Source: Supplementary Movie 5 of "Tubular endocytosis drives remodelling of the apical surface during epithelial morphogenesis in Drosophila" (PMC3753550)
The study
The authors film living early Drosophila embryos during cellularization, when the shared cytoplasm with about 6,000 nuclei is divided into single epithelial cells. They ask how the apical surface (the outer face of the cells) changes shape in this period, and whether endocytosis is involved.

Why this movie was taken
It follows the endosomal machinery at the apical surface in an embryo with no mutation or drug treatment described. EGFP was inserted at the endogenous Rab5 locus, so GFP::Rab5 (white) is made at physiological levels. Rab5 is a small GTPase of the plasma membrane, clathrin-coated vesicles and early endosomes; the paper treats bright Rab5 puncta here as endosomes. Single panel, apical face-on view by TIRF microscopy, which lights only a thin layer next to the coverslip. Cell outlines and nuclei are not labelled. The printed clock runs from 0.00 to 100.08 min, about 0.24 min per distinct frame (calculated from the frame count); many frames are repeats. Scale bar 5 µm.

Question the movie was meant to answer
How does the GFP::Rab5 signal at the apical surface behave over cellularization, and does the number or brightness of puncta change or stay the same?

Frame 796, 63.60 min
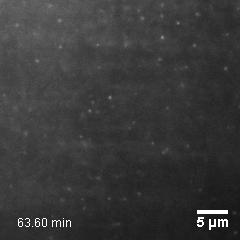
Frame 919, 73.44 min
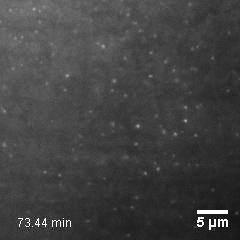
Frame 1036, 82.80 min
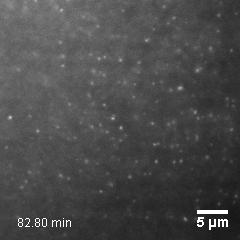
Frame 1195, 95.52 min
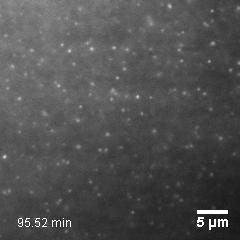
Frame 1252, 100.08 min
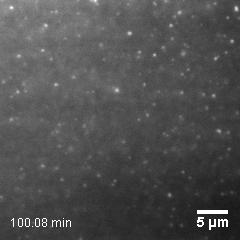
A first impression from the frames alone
Apical Rab5 endosomes shift from a sparse, slowly rising population to a dense plateau, mainly through more frequent arrivals. Seen: resolved puncta go from about fifteen to twenty in the first 25 min to about fifty-five at 63.60 min and 110 at 82.80 min, then stay near 100 to 115. The notes record that appearances rise four- to fivefold while average visible time grows only by about a third. Inference: the cortex probably changes to a higher rate of endosome formation or delivery, then reaches a new balance in which departures catch up. A late step to a higher steady flux is more specific than a simple increase, and could mark a developmental switch in apical uptake. The printed clock alone cannot tie it to a furrow stage. Flattening into the TIRF layer remains a rival.

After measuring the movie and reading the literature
Published endosome rise; uptake switch not established
In this one embryo Rab5-marked endosomes at the outer surface become several times more visible and then level off, as the paper already plots, but background light rises at the same time, so the film cannot show that the cause is a switch in the rate of uptake.

Few bright Rab5 spots mark the embryo's outer surface early in this film, and many do late. The reader saw this correctly. At fixed contrast, puncta go from about 16 to about 143, slowly to 57 min on the clock, quickly to 86 min, then flat. All 12 of 12 tiles rise. Spot shape and saturation do not explain it. This is one embryo.

The paper already reports it. The text cites this movie for a threefold rise, Fig 2k plots it in three embryos beside a cargo curve that plateaus, Fig S3b ties it to furrow length, and Fig 7 shows puncta lost when dynamin is inactive.

The reader's addition was a late step in arrivals. The film lacks what would test its cause: a soluble reference, a furrow marker, cargo or fast sampling. One result counts directly against a claim about number: a uniform brightening of about fourfold reproduces late counts at all three thresholds tried. More endosomes and brighter endosomes are not separated.

Background light matters too. It is level to 53 min, then rises and levels off almost with the spots. Before it moves, 12 of 12 tiles already show more puncta, 1.65-fold overall, so illumination is not the whole story. Scaling the threshold to background cuts the total rise from 8.8-fold to 4.3-6-fold and the acceleration from 9.0 to 2.4-4.7, but does not remove it. A real acceleration therefore remains possible. The likeliest reading is a true increase, made steeper by cortex entering the lit layer.

On arrivals, appearances rise 4.4- to 6.4-fold while tracked length rises 28-32%, close to the reader's figures. The brightest 25 spots show no lengthening, and autocorrelation and next-frame matching do not lengthen. Longer residence is not the main cause; a modest lengthening is not excluded. Tracks last about two frames of 14.4 s, so an appearance may be formation, delivery, entry into the lit layer or a brightness crossing.

The clock is doubtful: 6,005 s here against 2,640 s in Fig 2k. Movie 6 gave no clean repeat: raw counts fell, normalised bright counts rose with noise. The nearest other paper opened, PMC4359736, concerns dynamin at furrows in earlier cycles.

Verdict: observation sound and already published; a switch in uptake is neither shown nor excluded.

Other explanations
(1) True developmental switch to higher flux near 57 min. For: acceleration survives scaling (2.4-4.7-fold, intervals exclude 1); appearances rise 4.4- to 6.4-fold against 28-32% in tracked length. Against: appearances are threshold crossings at 14.4 s sampling with tracks of about 2 frames, and background turns up at nearly the same time (53 versus 57 min). About 30%, overlapping with the best explanation.
(2) Purely optical. For: joint rise and plateau; uniform-brightening fit. Against: 12 of 12 tiles rise before background; spot profile constant; published two-photon rise and dynamin loss. About 15%.
(3) Brighter rather than more endosomes. For: mean contrast above threshold 10.4 to 17.3; the scaling fit. Against: nothing decisive in this film. About 30% as a major contributor.
(4) Longer residence as main cause. For: +28% and +32% at fixed and background-relative thresholds, more than the simulated effect of crowding alone, 2.68 to 2.78. Against: too small for a 4- to 9-fold rise; brightest-25 length flat; autocorrelation not longer and matching lower. About 5% as main cause; a modest lengthening is not excluded.
(5) Focus drift, saturation, repeated frames, bleaching. Against; bleaching would lower counts. Under 3%.

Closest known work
PMC3753550 (opened; source): same film, rise and plateau, tied to cargo and furrow length. Left as new: only the split into arrivals and residence, unproven here.
PMC4359736 (opened, passages): nearest other paper; dynamin-mediated uptake in syncytial embryos is high in interphase and reduced in metaphase, with cargo in Rab5 compartments of shibire embryos. Same: staged change in endocytosis in the early fly embryo. Differs: furrow membrane, earlier cycles, fixed Rab5 staining, no apical Rab5 count over time.
PMC12839969 and PMC8585776 (search abstracts only, not opened): MIM and endocytosis in syncytial membrane remodelling; Rab5ab-dependent membrane removal in zebrafish.

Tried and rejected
My own first reading, that the late step is mostly background, was too strong: acceleration survives scaling at all three offsets. My reading that lengthening is only a threshold effect also weakened: it persists at a background-relative threshold, and the brightest-25 test picks a different subset late, so it matches rank, not brightness. Simulation resolved tau 2.5, 3.3 and 5 in track length at both densities, but autocorrelation was not monotonic at low density (0.30, 0.26, 0.33), so it is weak evidence for the early period. High-pass correlation of count with background is 0.16, 0.33, -0.09: flicker does not set counts. Negative peaks at contrast 3.5 rise 17 to 356, so low thresholds were not used; noise-scaled thresholds still rise about 21 to 83. Movie 6 as a repeat: inconclusive.

